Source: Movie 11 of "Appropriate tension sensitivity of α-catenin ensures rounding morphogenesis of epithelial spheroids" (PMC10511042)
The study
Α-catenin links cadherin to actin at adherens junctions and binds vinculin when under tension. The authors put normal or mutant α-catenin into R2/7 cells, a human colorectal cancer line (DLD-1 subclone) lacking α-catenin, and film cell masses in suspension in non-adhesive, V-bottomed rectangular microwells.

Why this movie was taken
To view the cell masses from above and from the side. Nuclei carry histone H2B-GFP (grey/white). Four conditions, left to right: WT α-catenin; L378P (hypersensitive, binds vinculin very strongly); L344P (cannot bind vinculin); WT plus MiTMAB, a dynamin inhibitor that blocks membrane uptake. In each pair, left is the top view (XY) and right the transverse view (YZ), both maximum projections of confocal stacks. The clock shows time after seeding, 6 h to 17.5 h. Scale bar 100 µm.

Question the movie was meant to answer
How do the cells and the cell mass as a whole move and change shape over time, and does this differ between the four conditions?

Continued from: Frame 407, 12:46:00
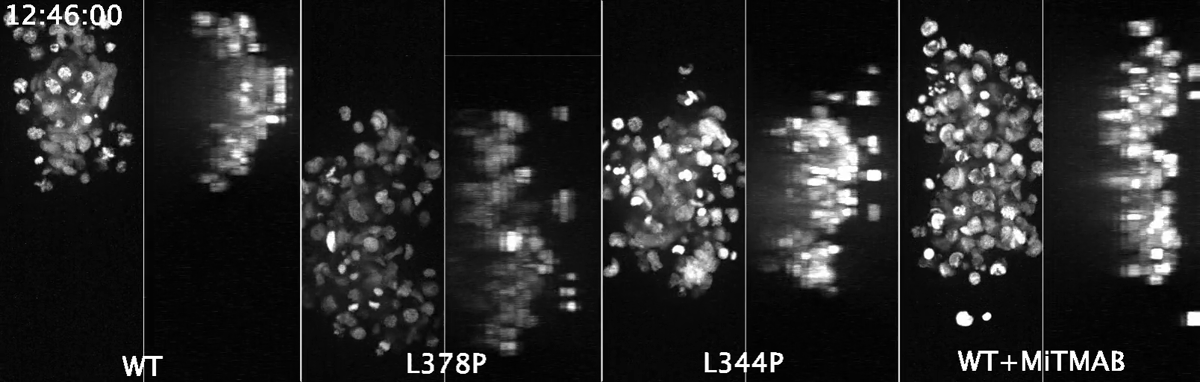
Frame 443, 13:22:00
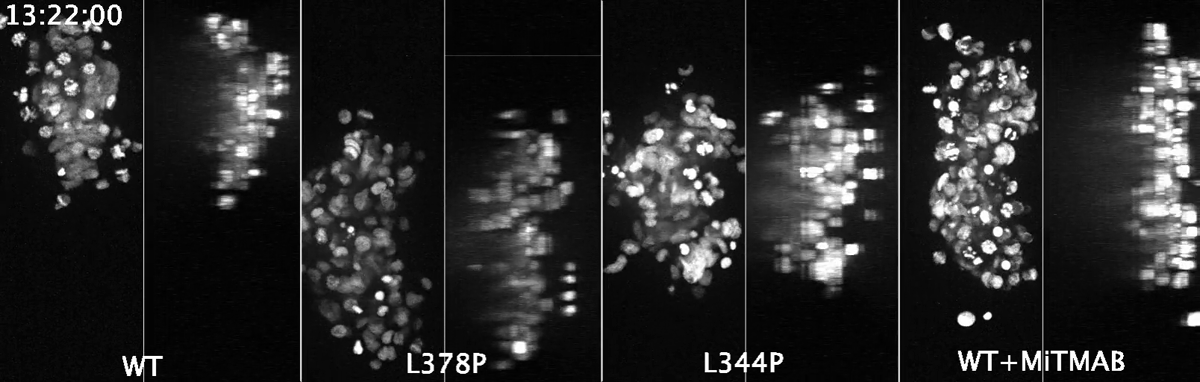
MiTMAB-treated cells rearrange most. Their mass levels abruptly between about 12:54 and 12:58, then sinks as a whole toward the level of the detached nuclei over the next ten minutes or so, while from 13:10 a waist forms along one side in the top view. From above it narrows from about 95 to 75 µm without becoming longer or thinner in the transverse view, so cells probably roll or settle together into the trough rather than spread or compact. Paired chromatin bars at the waist keep nearly the same spacing from about 13:00 to 13:22, longer than anaphase usually lasts, so this division may be stalled; scattered chromatin fragments suggest that other cells are dying.

WT cells partly relax their arch: the end in view lengthens modestly and tapers. Several cells around the WT mass keep cross-shaped or three-armed chromatin throughout these 36 minutes, probably prolonged multipolar mitoses, so abnormal mitosis is not confined to the treated cells.

L378P cells lower one end toward the floor and slide slightly along the trough, but stay long and gently curved, so strong vinculin binding still yields no lasting compaction.

L344P cells keep their short clump, but the notch beside the end lobe deepens by 13:22, so its parts remain incompletely fused.

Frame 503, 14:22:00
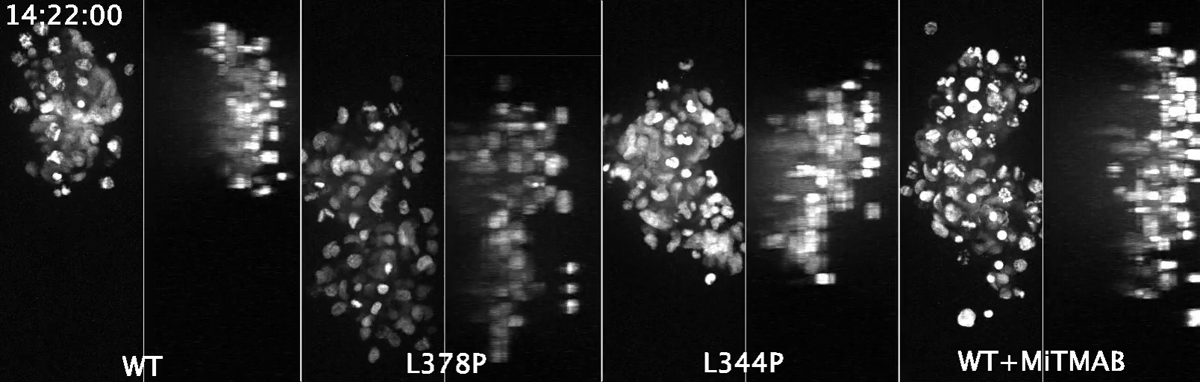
MiTMAB-treated cells briefly gather into a broader, deeper mass and then loosen again. Their waist fills by about 13:42 and some cells rise above the rest by 14:02, but between 14:12 and 14:22 the waist reopens and the mass separates into two connected groups, with a loose tail toward the detached nuclei. These cells still rearrange together but do not stabilise the compact form. Many compact or fragmented nuclei suggest that cell death may now weaken cohesion.

WT cells retract their tapered end into a rounder contour, suggesting compaction, though the other end touches the edge of view. The cell with cross-shaped chromatin trails from about 13:42 to 14:02, possibly because mitotic rounding weakened its hold.

L378P cells lift one half off the floor while the other deepens, without shortening; stragglers remain below. L344P cells fill much of the notch and raise the end lobe, mainly after 14:02, forming a continuous but still curved clump.

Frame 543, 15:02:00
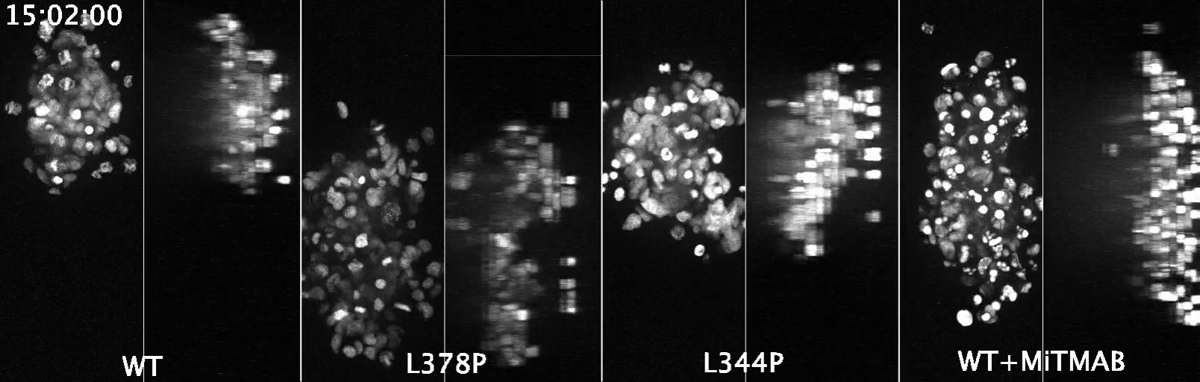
L344P cells draw their end lobe in slightly by about 14:28, then the whole clump slides along the trough with little further shortening, its opposite end advancing about 20 µm by 15:02. The step in the transverse view becomes a smooth ramp, so lobe and body are now better integrated even though length falls only a few percent. Cell rearrangement can therefore continue without vinculin binding, although the top-view indentation persists.

MiTMAB-treated cells undo their separation into two groups, but unsteadily: they form a narrow, shallow column by 14:42, widen and deepen by 14:48, then narrow again by 15:02 as cells reach the detached nuclei. Narrowing and sinking together suggest rolling or slipping into the groove rather than compaction, and the many condensed nuclei still fit cell death.

L378P cells draw one end in slightly, leaving a cell behind by 14:48, and sharpen the step between their deep and raised halves. Bending thus remains local and the mass long.

WT cells settle into a smoother oval with little length change, suggesting stable cohesion, though one end still touches the edge of view.

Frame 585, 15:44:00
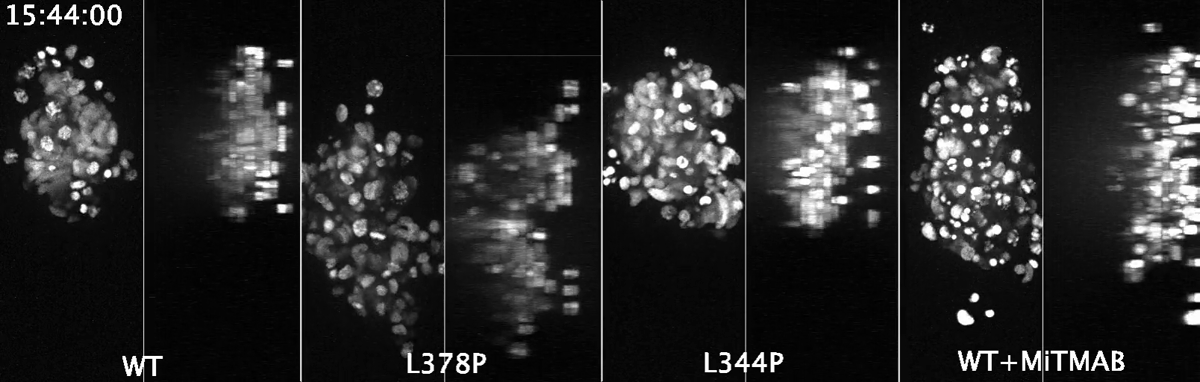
MiTMAB-treated cells abruptly pull back from the detached nuclei. Mainly between 15:30 and 15:44 the leading end retracts and lifts off the floor, leaving a few cells beside those nuclei and a reopened gap. The mass also becomes shorter and deeper, so despite many condensed or fragmented nuclei, enough cells stay linked to move together, though slipping may help.

L344P cells advance their compaction: the ramp levels gradually into a blocky profile, the indentation fills further, and the mass shortens slightly. Lobe and body are now largely integrated without vinculin binding, while stragglers remain on the floor.

L378P cells soften the step between their halves by about 15:16 and draw in modestly. A cell with rounded, textured chromatin separates at one end, and the other thins into a loose tail, so cohesion is uneven.

WT cells slide fully into view and straighten their arch. Their core stays compact, but one end narrows among looser cells, so the smooth oval noted earlier was not permanent.

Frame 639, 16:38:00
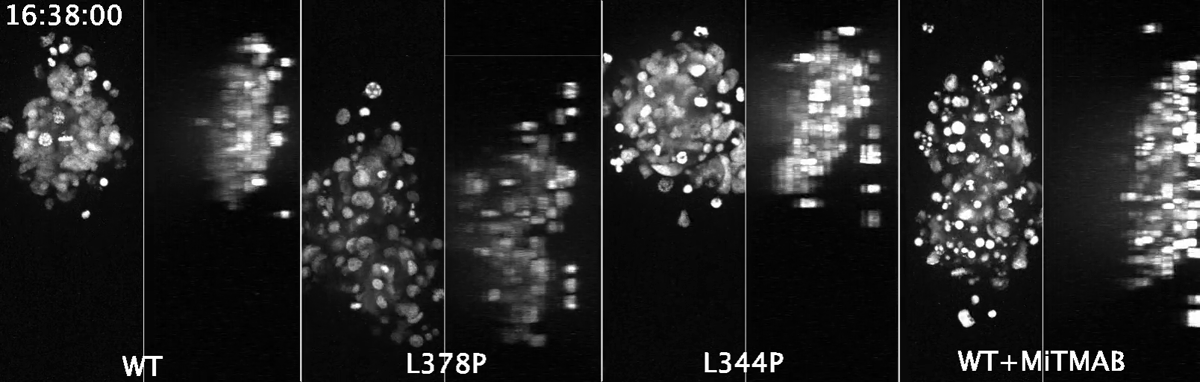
L344P cells tilt their compact clump as one body. It holds a blocky transverse profile until about 16:12, then one end lifts off the floor while the other sinks, giving a clear slope by 16:38, and the clump slides about 30 µm along the trough. Its length hardly changes and it stays nearly round from above, so compaction survives the tilt, unlike the earlier folds that opened again. Linked cells without vinculin binding probably roll or slide together, leaving poorly attached stragglers on the floor.

L378P cells gather their loose tail into a broad end lobe, mostly by 16:20, and even out their height. The mass stays long, with stragglers beneath it. The separated cell's chromatin becomes several bright lobes, possibly fragmenting.

WT cells become pear-shaped: the main body rounds while a narrower end persists, so compaction is uneven. Bar-like chromatin suggests a metaphase cell there.

MiTMAB-treated cells briefly stretch toward the detached nuclei around 16:02 to 16:12, then partly draw back. More small, bright chromatin pieces suggest continuing death, yet most cells still move together.

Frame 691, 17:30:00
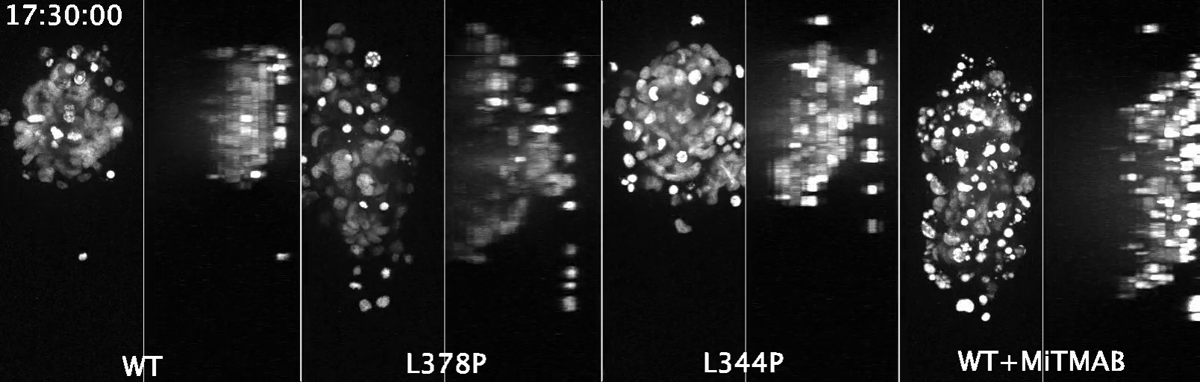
L378P cells again fail to hold a compact shape. Between 16:44 and 16:46 most of the mass moves abruptly along the trough, its centre shifting about 65 µm in a single two-minute step, exposing stragglers left on the floor, and both ends rise while the middle stays low, forming a deep V in the transverse view. Between 17:26 and 17:28 it drops back toward its old place and flatter profile, then by 17:30 it returns to the V. Two such reversals within four minutes, while the stragglers stay still, fit a curved, linked body rocking or slipping in the trough better than contraction and relaxation of its cells. At 17:30 it is a narrow, tapered column about 220 µm long with both ends raised, so it has bent and moved as a unit without stable rounding.

WT cells gradually draw their narrow end into the body, shortening by about a fifth and replacing the pear shape with a nearly round one. A compact bright nucleus, probably of a shed cell, moves steadily about 35 µm away from the mass. L344P cells keep their rounded clump as its slope eases slightly, so compaction persists without vinculin binding. MiTMAB-treated cells lengthen slightly toward the detached nuclei; many condensed chromatin pieces remain, consistent with widespread death weakening cohesion.

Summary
Cadherin and α-catenin couple the actin cortices of neighbouring cells, so on a non-adhesive surface contraction should pull cells together, while lasting compaction also needs rearrangement. At 06:00 all four masses were elongated. WT cells shortened from about 280 to 220 µm by 06:56, sprang back to about 260 by 07:16, then compacted to a nearly round mass, about 130 µm long, by 17:30. L344P cells folded sharply by 07:48 and partly reopened by 08:38; from about 10:50 they held their compaction, fusing lobe and body by 15:44 into a rounded clump. L378P cells stayed long until about 08:00, then repeatedly tipped one end up and down; the deep mound at 10:00 partly lay beyond the imaged depth, the levelled mass at 11:34 was still about 205 µm long, and at the end it rocked back and forth within minutes, about 220 µm long. MiTMAB-treated cells folded early, to about 150 µm, but reopened by 08:06 and later shifted, narrowed and sank toward the floor, ending long amid many condensed or fragmented nuclei. Folding was thus often reversible, and only some masses turned it into stable rounding. Contraction and junctions are inferred, because H2B-GFP shows only nuclei.

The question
The movie answers this partly. All masses move collectively by shortening, bending, lifting and sliding, and their outcomes differ. WT and L344P masses become compact and rounded (compare 06:00 with 17:30), so rounding did not require α-catenin's vinculin binding here. L378P cells bend and move as a linked unit but do not hold a round shape (11:34, 13:22, 17:30), possibly because over-stabilised junctions hinder rearrangement. MiTMAB-treated cells compact transiently (07:48), then end long and shallow (17:30), but cell death prevents attributing this to blocked uptake alone. One mass per condition, unequal starting shapes, trough contact and masses leaving the view limit the comparison. Other brightfield movies of the study point the same way: three L344P masses round up, while three L378P masses and MiTMAB-treated masses of all three α-catenin types stay irregular or elongated. WT and L344P cannot be ranked.

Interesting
1. Abrupt collective jumps within single two-minute steps, such as MiTMAB (10:06 to 10:08), L378P (10:08 to 10:10), L344P (10:10 to 10:12) and L378P again (16:44 to 16:46), could mean stored tension is released, or a stiff curved mass slips or rocks in its trough. L378P moves back and forth again between 17:26 and 17:30, which favours rocking there. Stragglers on the floor stay still during the L378P and MiTMAB jumps, so the field did not simply shift; the close timing of the first three still allows a shared mechanical disturbance. Tests: stationary beads in the wells, myosin inhibition and laser cutting.

2. L378P masses repeatedly leave individual cells on the floor while moving as a unit, clearly from 10:00 to 17:30. Strong linkage may not be uniform, or these cells may be dying, express less α-catenin or stick to the floor. I am confident of the separation, not the reason. Tests: α-catenin level and viability per cell, with E-cadherin imaging.

3. Condensed and fragmented nuclei accumulate under MiTMAB although some cells still show anaphase-like figures (about 09:34 and 13:00), the later one holding its spacing for over 20 minutes. In HeLa cells MiTMAB causes apoptosis mainly after failed cytokinesis, and the related inhibitor OcTMAB also kills colon cancer lines (PMC3142233), which fits but is not shown here; off-target toxicity remains possible. WT cells also keep cross-shaped or three-armed chromatin for long periods (12:46 to 13:22), so abnormal mitosis is partly independent of the drug and may reflect the line or imaging stress. Tests: caspase and membrane reporters, another dynamin inhibitor, dynamin knockdown and washout, and unilluminated WT controls.

